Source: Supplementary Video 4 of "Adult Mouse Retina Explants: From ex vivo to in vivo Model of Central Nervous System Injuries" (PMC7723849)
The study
The authors culture small pieces of adult mouse retina on poly-L-lysine and laminin, so that axons of retinal ganglion cells grow out onto the glass, and test whether these explants can be used to study axon growth and injury at the level of single axons.

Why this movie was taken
It is an example of live imaging of a growth cone, the structure at the end of a growing axon; no laser cut is mentioned for it. PTEN-floxed mice received AAV2-Cre (to delete PTEN, which activates the mTOR pathway) and AAV2-Lifeact-tdTomato in the eye before culture. Lifeact binds polymerised actin and is shown in greyscale (brighter means more signal). Single panel, fluorescence; the dark corners are the edges of a rotated image field. The printed clock runs from 00:00 to 05:00, apparently min:s, with about 301 distinct frames, so about 1 s apart. Scale bar 10 µm.

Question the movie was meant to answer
How do the growth cone of an adult axon and the polymerised actin in it behave over time in live culture?

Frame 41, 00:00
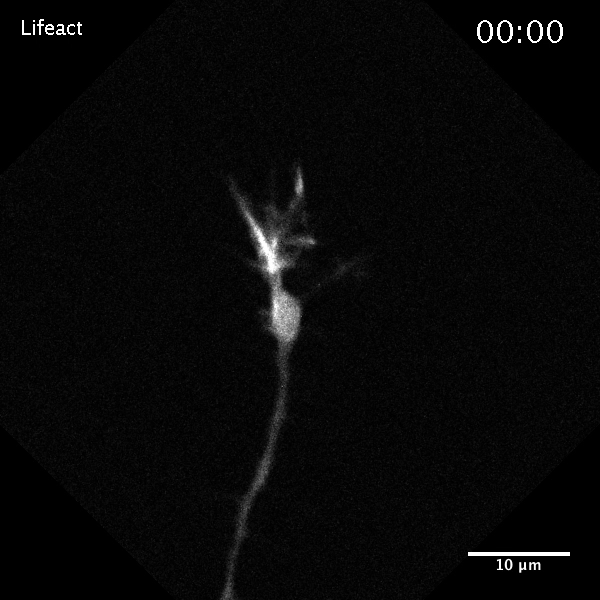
This is the tip of an axon regrown by an adult mouse retinal ganglion cell, a neuron that normally regrows poorly after injury. Cre-mediated PTEN loss should raise PI3K–mTOR signalling and growth capacity, although this movie has no PTEN-intact axon for comparison. In growth cones generally, actin polymerises at the leading edge into filopodial bundles and lamellipodial mesh, while myosin II and membrane resistance drive that actin rearward. Adhesions, here probably integrins on laminin, can grip the flow and turn it into traction, and microtubules then advance from the axon shaft. The recording asks how this actin turns over and whether the tip advances.

The growth cone starts out polarised and rich in filopodia. Lifeact is strongest in a straight bundle about 9 µm long that converges on the narrow neck, with shorter protrusions and a faint veil between them, so F-actin is concentrated distally. One filopodium carries a dense actin segment near its end. Behind the neck, the axon swells to about 3 µm wide with fairly even signal, probably unbound probe in a thick, organelle-filled volume rather than dense F-actin. A faint, splayed process reaches sideways from it. The shaft is dimmer and smooth. A single frame cannot distinguish growing from retracting protrusions.

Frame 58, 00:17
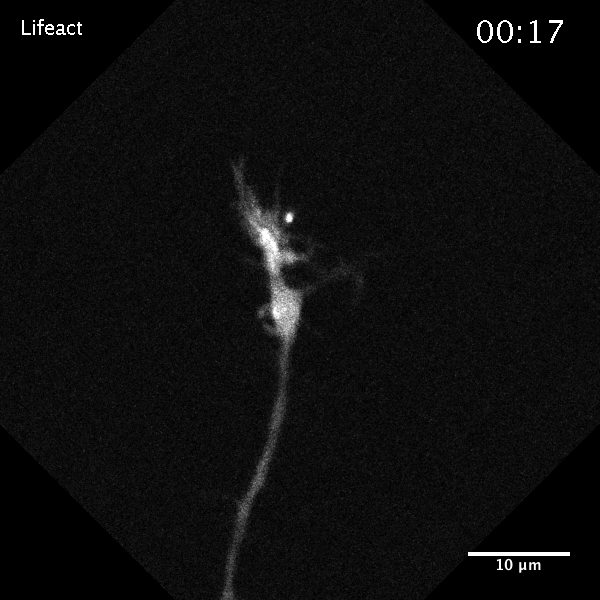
The growth cone is rebuilding its actin within seconds rather than simply advancing. The dense segment on one filopodium moves about 3 µm toward the growth cone's base, fastest at first, and shrinks from a rod to a bright spot. A rod that shortens to a spot while staying bright is best explained by the filopodium swinging upright, so that its bundle is seen end-on; filopodia of other cells sweep, bend and buckle in this way (PMC8960877). Rearward flow or retraction could contribute, because the average of about 0.2 µm/s lies within the 150 ± 131 nm/s measured for actin transport along filopodia-like tethers of other cell types (PMC8960877).

Meanwhile, the straight main bundle loosens into a broader fan, whose leading end reaches about 2 µm farther. Its densest F-actin now lies slightly farther from the neck, suggesting local assembly, rebundling or both. The neck thickens and the swelling becomes wedge-shaped, perhaps as cytoplasm enters the neck. A small curled protrusion grows from the swelling's flank, while the sideways process bends at its end. The shaft stays put, so tip remodelling has not yet become axon elongation.

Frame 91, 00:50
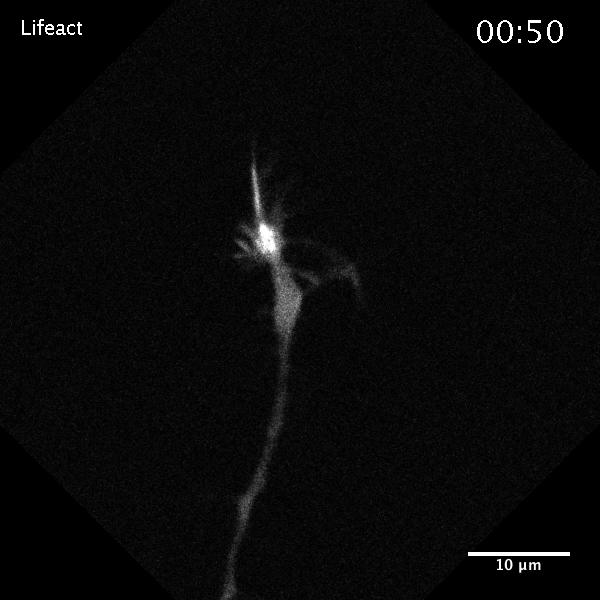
The growth cone first swings a filopodium across its flank, then gathers its scattered actin into one node. The dense spot stretches into a rod from 00:20, and by 00:24-00:25 a continuous arched filopodium about 9 µm long lies along the rod's path and reaches the end of the sideways process. Polymerisation cannot add that much in two or three seconds, so a filopodium previously seen end-on has probably toppled sideways into focus.

A short side protrusion brightens at its end, then folds back within about 10 s, leaving two dense F-actin foci at the fan's base. By about 00:42 these have merged into one focus about 3 µm long, perhaps through myosin II contraction and crosslinking, though new assembly could contribute. From there the loose fan gives way to a straight bundle about 8 µm long, probably fascin-crosslinked, reaching only about 1 µm beyond the old tip. Short filopodia then splay from the node's flank.

The curled protrusion is resorbed, and the swelling narrows as its rear shifts forward by roughly 1 µm. The node itself has not advanced, so reorganisation still outweighs elongation.

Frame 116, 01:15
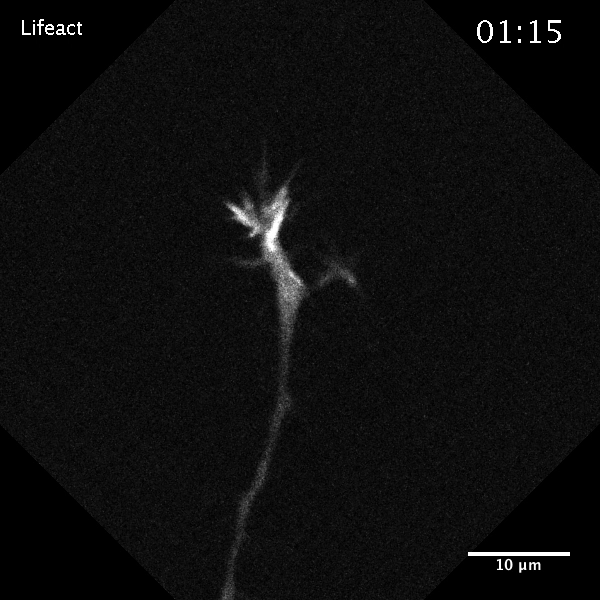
The growth cone is dispersing its compact actin node and rebuilding it as a two-armed fan, which redirects its filopodia without moving their tips forward. The straight bundle fades within about 10 s while the node elongates and bends. A dense F-actin streak then extends 2-3 µm rearward along the neck in roughly 4 s, faster than typical retrograde flow. Myosin-driven bundle sliding or a bundle tilting into focus is therefore more plausible than flow alone, and only a fading focus remains at the swelling's shoulder.

From about 01:07, Lifeact-rich filopodia spread to one side and a new bundle about 6 µm long forms on the other, probably by renewed barbed-end assembly plus rebundling. A thin filopodium also extends from the neck, while the arched one disappears, leaving the sideways process joined to the shoulder.

The neck stays filled, and the swelling tapers into it as its rear moves forward by about 1-1.5 µm, leaving thin shaft where it lay. Cytoplasm is therefore advancing and the axon has begun to lengthen, although the densest actin stays near its earlier position.

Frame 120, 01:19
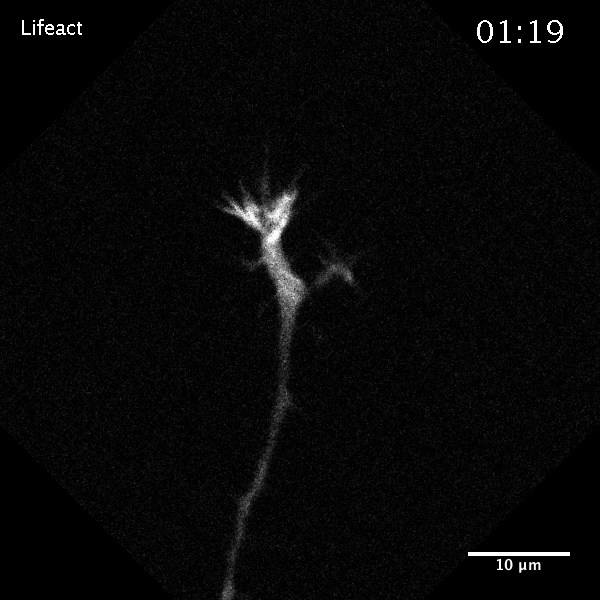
The growth cone is opening its two-armed fan further, spreading F-actin from a few tight bundles into more, thinner filopodia. The arm on the side of the neck filopodium frays into several spikes, the longest reaching about 1 µm farther out in 4 s. That is fast for barbed-end elongation alone, so existing bundles are probably also splitting and pivoting apart. In the opposite arm, the solid streak shortens toward the fan's base while Lifeact spreads into a wider distal patch, consistent with unbundling or mesh assembly between filaments.

The filopodium on the neck loses about 2 µm of visible length, through retraction or tilting out of focus, so protrusion and withdrawal coexist within micrometres. The actin edge on the swelling's shoulder disappears within about 2 s, and the swelling rounds up, perhaps because local cortical tension relaxes or cytoplasm shifts. The fan's base and the shaft stay put, so the growth cone is widening its search without elongating the axon.

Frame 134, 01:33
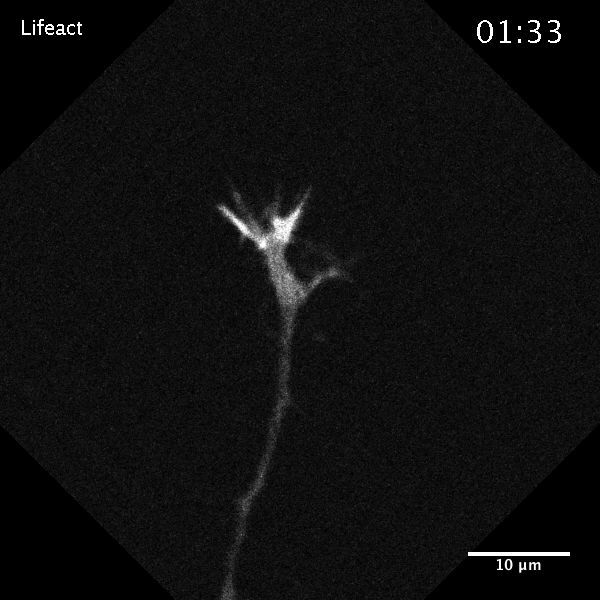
The growth cone is gathering its frayed fan back into two dense filopodial bundles, reversing the unbundling just described. On the side nearer the neck filopodium, the spikes first blur and dim until about 01:24. A thin filopodium with a bright focus then appears, and between about 01:28 and 01:33 it becomes a straight bundle roughly 6 µm long, probably by zippering and fascin crosslinking. Its tip reaches no farther than the old spikes, while its root shifts about 1-1.5 µm rearward and gains a compact F-actin focus, as myosin pulling or retrograde flow could produce. Tilting into focus may exaggerate the brightening.

The opposite arm first broadens into a patch, then condenses into a wedge tapering to one filopodium. The neck filopodium disappears.

Meanwhile, the sideways process joins the shoulder through a continuous stalk, and the swelling tapers into it. This suggests adhesion-based tension or cytoplasm entering a possible branch, though no microtubules are labelled. The taper behind the swelling shortens by up to about 1 µm, so thin shaft is probably still being laid down slowly while the front holds its place.

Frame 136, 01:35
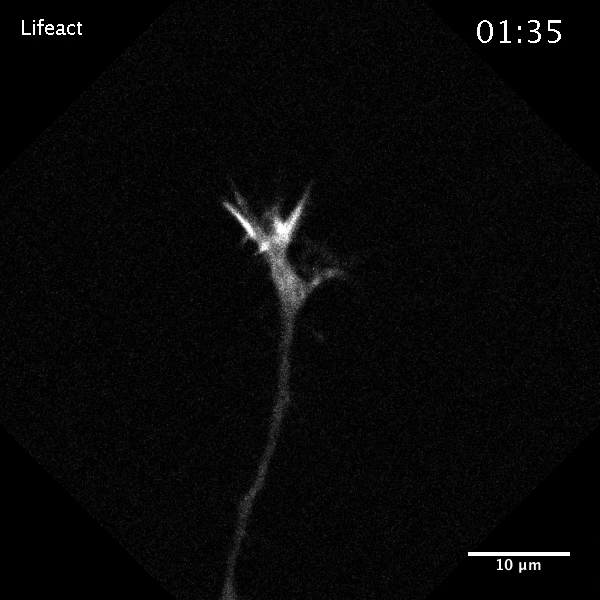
The growth cone keeps its two-bundle layout but is starting to uncouple one bundle from its root. On the side nearer the former neck filopodium, F-actin thins between the bundle and the compact focus at its base. The bundle's tip pivots about 0.5 µm toward the growth cone's axis, while the focus barely moves. Local severing, perhaps by cofilin, or myosin pulling at the root could produce such a break, but the bundle may also be bending out of the focal plane there. A short spike appears beside the focus and another becomes clearer on the bundle's flank, so filaments may be splaying or nucleating where the bundle loosens.

In the opposite arm, the Lifeact-rich wedge narrows and its signal extends farther along the filopodium, consistent with continued bundling. The stalk to the sideways process persists, and the shaft does not elongate. The general dimming also affects the background, so it is not evidence of actin loss.

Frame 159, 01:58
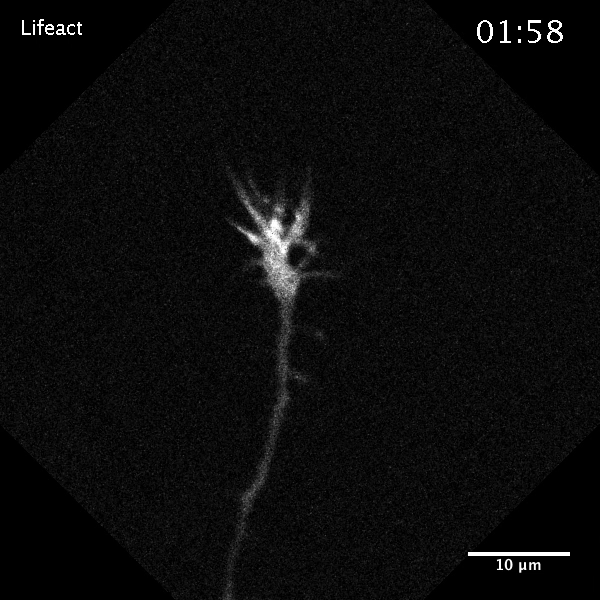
The growth cone is consolidating: its neck fills out into a broad central body while filopodia spread from it. By 01:43 the bundle nearer the former neck filopodium has swung toward the axis and carries a longer, thinner tip, about 1-2 µm beyond the earlier one, probably through barbed-end elongation. By 01:50 its F-actin is continuous with the body again, so my suggested severing looks less likely than bending out of focus. A spike at its root grows to about 3 µm by 01:54, then the main bundle dims and splays as a dense actin focus appears between the arms.

On the other flank, the faint veil condenses into an F-actin-rimmed loop around a dark gap about 2 µm wide, probably bare substrate between joined filopodia, though a vacuole excluding the probe is possible. The sideways stalk thins, weakening the branch idea. The swelling's rear tapers forward by roughly 1 µm, consistent with cytoplasm moving forward, an early step toward advance. A small filopodium also sprouts from the otherwise steady shaft.

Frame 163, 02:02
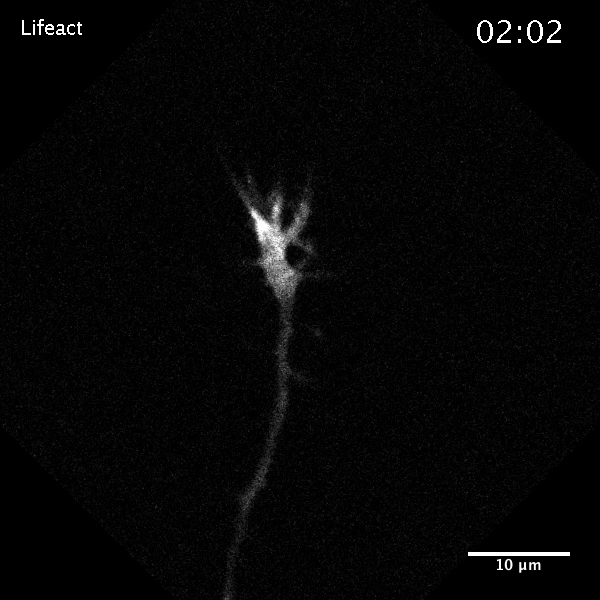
The growth cone is merging two neighbouring actin structures into one thick bundle root, shifting its densest F-actin to one flank. The root spike shortens and pivots toward the main bundle from 01:59 to 02:01, while the focus between the arms moves about 1.5 µm toward it; by 02:02 they form a single Lifeact-rich wedge. Convergence from both sides within 4 s suggests lateral zippering by crosslinkers, perhaps aided by myosin II, rather than new polymerisation alone.

The bundle continuing from this wedge shows a faint tip about 2 µm farther out. That is fast for barbed-end growth, so straightening or tilting into focus probably contributes. Where the focus was, a small distal spot becomes a short rod about 2-3 µm long, leaving a separate central filopodium.

The opposite arm and the loop around the dark gap persist, so remodelling is local. The central body and shaft hold position: the growth cone is biasing its actin to one side without advancing.

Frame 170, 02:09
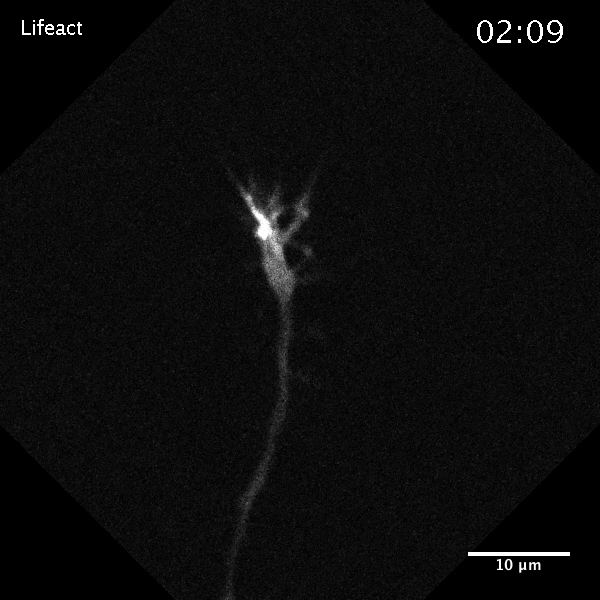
The growth cone is tightening its one-sided actin wedge into a narrow bundle with a compact root, the clearest sign yet of actin being pulled inward on this flank. Between about 02:06 and 02:09 the wedge thins into a straight bundle 4-5 µm long, while its densest F-actin gathers into a knob 0.5-1 µm farther rearward. That is around 0.1-0.2 µm/s, fast but plausible for retrograde flow plus myosin II contraction; crosslinking probably compacts the filaments as they arrive.

The central body narrows and loses its small lateral spikes, so cortical tension may be rising there, reversing the earlier broadening. The opposite arm thins at its base but gains an F-actin node, from which a fine filopodium reaches 1-2 µm farther, by assembly or by tilting into focus.

The loop's outer rim thins and breaks up around a wider gap, favouring bare substrate over a vacuole. The shaft holds still, so this contraction has not yet produced forward traction.

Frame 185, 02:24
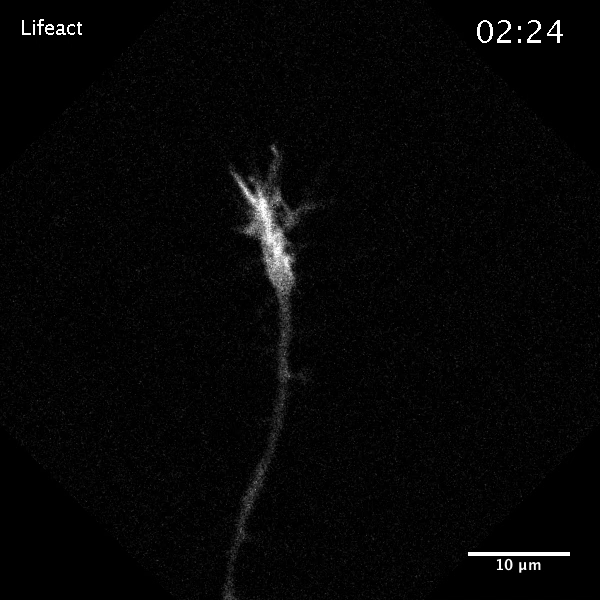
The growth cone is unloading its compact actin knob in both directions along its axis, and its dense front moves forward. From 02:12 the knob stretches, by 02:15 a second straight bundle rises from it beside the outer one, and by 02:19 a continuous streak runs from the fan into the body. By 02:24 the dense Lifeact signal ends about 2.5 µm farther rearward but also begins about 1.5 µm farther forward. The rear edge moves at about 0.2 µm/s, as flow plus myosin II-driven sliding could produce. The forward spread needs something else: assembly, rebundling or a bundle rotating into focus.

A side spike sprouts where the knob was and broadens into a small veil, suggesting new branched assembly there. Distally, a separate outer bundle becomes distinct while a central filopodium reaches 2-3 µm farther and ends bent, as if its tip had met resistance. The opposite arm swings sideways, and the loop collapses against the body, whose flank becomes jagged.

The body's rear moves forward only slightly, so the front is filling ahead of the shaft: rearward actin movement and forward advance go on together.

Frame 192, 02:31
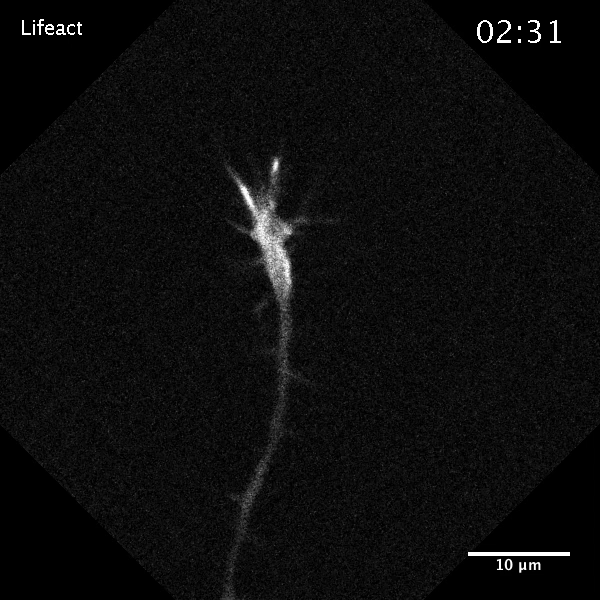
The growth cone is disassembling its axial F-actin streak and becoming spikier along its margins, while the body holds its place. Lifeact becomes more even through the body, with a dense ridge along one rear flank, where the jagged edge smooths. Cortical bundling under myosin tension would explain this, and the body's rear tapers toward the shaft.

The central filopodium shortens by about 1 µm while its bent tip straightens into a dense rod, which moves rearward at roughly 0.3 µm/s after 02:28. This suggests retraction with bundle compaction or folding, though tilting could also concentrate the signal. Its neighbour keeps a fine tip beyond its own dense segment, so the two bundles are behaving differently.

The side veil narrows into a filopodium, suggesting mesh was rebundled or lost. The opposite arm pulls into a compact root as its fine process reaches 1-2 µm farther. Faint filopodia also appear along the neck and shaft, so actin assembly extends behind the growth cone, but without elongating the axon.

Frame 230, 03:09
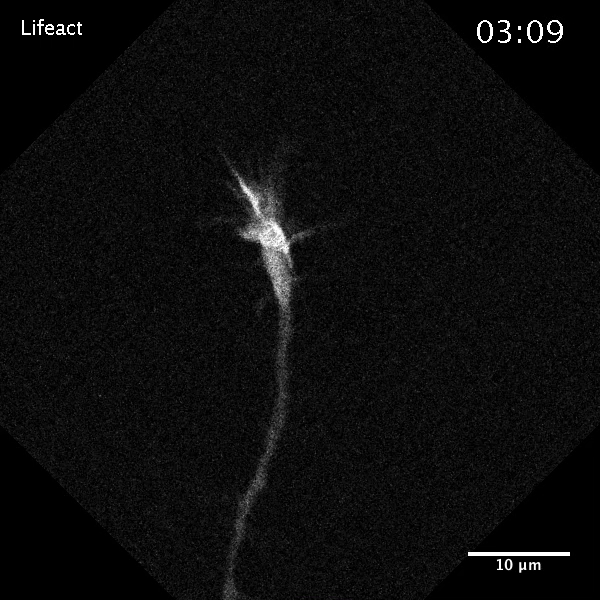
The growth cone is carrying a dense piece of filopodial actin back to the front of its body, where a filopodium then swings down. The dense rod compacts to a round spot by about 02:40, moves nearly 6 µm rearward at a steady 0.2 µm/s, and reaches the body at about 02:55. Within the next two seconds a bundle nearly 6 µm long appears from that point, pointing back and outward across the opposite arm. Polymerisation cannot build that so fast, so a bundle must have pivoted into focus. The spot may therefore be a standing filopodium seen end-on, carried back on the actin flow before it toppled. Buckling or coiling of a bundle pulled by myosin II remains possible.

A dense node about 3 µm wide then forms. By 03:09 it has a short flange on one flank and a faint distal veil, suggesting unbundled filaments or new branched assembly. The neighbouring bundle re-forms as a straight bundle, so these changes are local.

The opposite arm first shortens to a stub. The toppled bundle and the arm's thin outer process form a kink at 03:03, and by 03:09 the bundle has merged with the node, leaving the arm straight. The shaft's small filopodia disappear, and the axon does not elongate measurably.

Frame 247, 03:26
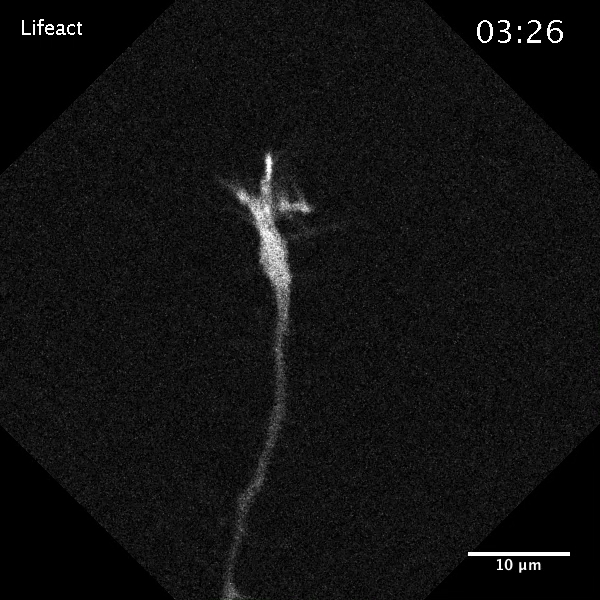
The growth cone is dispersing the F-actin node delivered at its front while converting the distal veil into a new filopodial bundle. By about 03:15 Lifeact is nearly even through the body, and the veil narrows into a straight central bundle, probably by lateral zippering of filaments. From 03:20 this bundle carries a dense tip segment, which moves rearward by roughly 1 µm by 03:26, close to the speed of the rod reeled in earlier. A second round of retrieval may be starting, although tilting or compaction could look similar.

The neighbouring bundle shortens by about half and swings outward, the flange thins into a filopodium that fades, and a dense rod grows on the opposite flank from about 1.5 to 3 µm. The rod has no clear link to the body, so its root is probably out of focus.

The filled body now reaches about 1 µm farther into the fork between bundles, perhaps as cytoplasm enters, but its rear and the shaft stay put.

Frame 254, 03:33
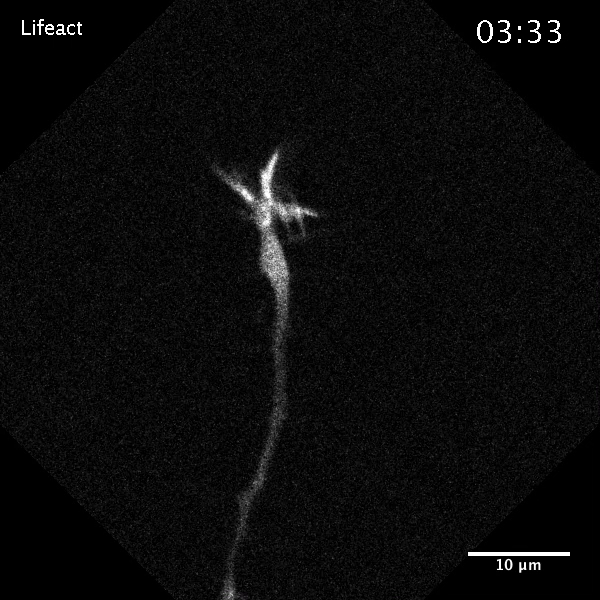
The growth cone is gathering F-actin into a hub where three filopodial bundles meet, while the zone joining that hub to the central body narrows. From about 03:28 a Lifeact-rich focus marks the fork. By 03:33 the waist behind it has roughly halved, to about 1 µm, undoing the recent filling of the fork. Actomyosin contraction there could squeeze cytoplasm back.

The central bundle keeps its length and bends sideways by nearly 1 µm at its tip, while its densest F-actin shifts about 1 µm toward the root. Retrieval of that actin therefore seems to continue without shortening the bundle, as rearward flow balanced by assembly at the tip would allow, although filament sliding or bending could look similar. The neighbouring bundle regains 1-2 µm, so its earlier shortening was reversible.

The flank rod now joins the hub, supporting a previously out-of-focus root, and bears two rearward spikes about 2 µm long. These could be splayed filaments or newly nucleated branches. The shaft does not elongate.

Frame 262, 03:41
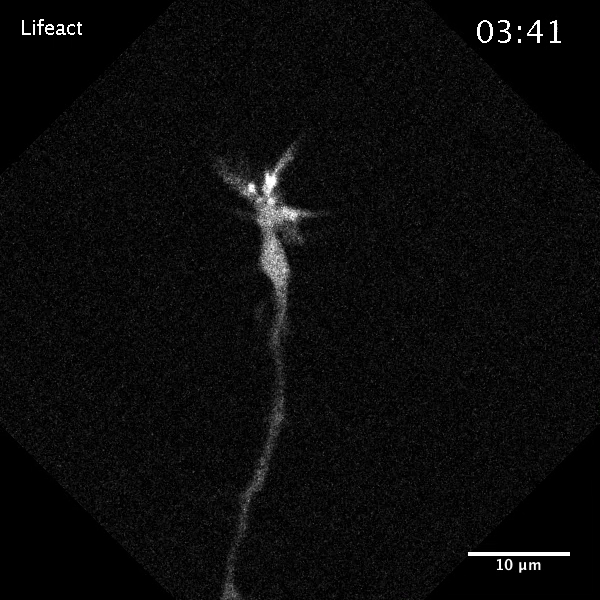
The growth cone is redistributing F-actin along all three of its bundles, leaving dense foci close to the hub and fine tips farther out. The central bundle kinks, and its thinner distal part reaches 2-3 µm farther by swinging outward. Its dense segment shortens to about 2 µm, mainly because its distal edge recedes at roughly 0.2 µm/s while its centre hardly moves. Bundle compaction with renewed tip assembly would fit, although tilting at the kink could both concentrate the signal and exaggerate the extension.

The neighbouring bundle condenses to a small spot as its distal part loosens into a diffuse veil, probably by unbundling. In the flank bundle, the focus shifts about 0.5 µm inward while the tip extends by about 1 µm, and its two spikes blur into a faint veil.

A fine filopodium emerges on the hub's opposite side and another clarifies beside the shaft. The hub broadens, but its waist stays narrow and the shaft does not elongate.

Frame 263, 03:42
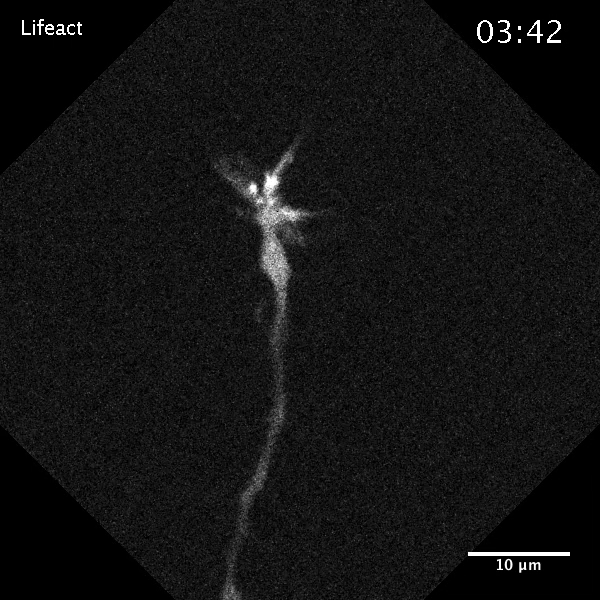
The growth cone keeps its three-bundle layout over this single second, so its actin architecture outlasts the interval between frames even though it is rebuilt over several seconds. The dense F-actin foci near the hub, the narrow waist and the shaft hold position to within about 0.3 µm, little more than the noise. At 0.2 µm/s, the retrieval speed seen earlier, actin would move only about that far, so this stillness does not show that flow has stopped.

The neighbouring bundle's veil now looks more like a narrow loop with a dimmer centre, which would fit two filament strands splaying apart but staying joined at the tip. The background also brightens across the field, which probably makes this veil and the fine process beside the shaft easier to see, so neither is good evidence of new assembly.

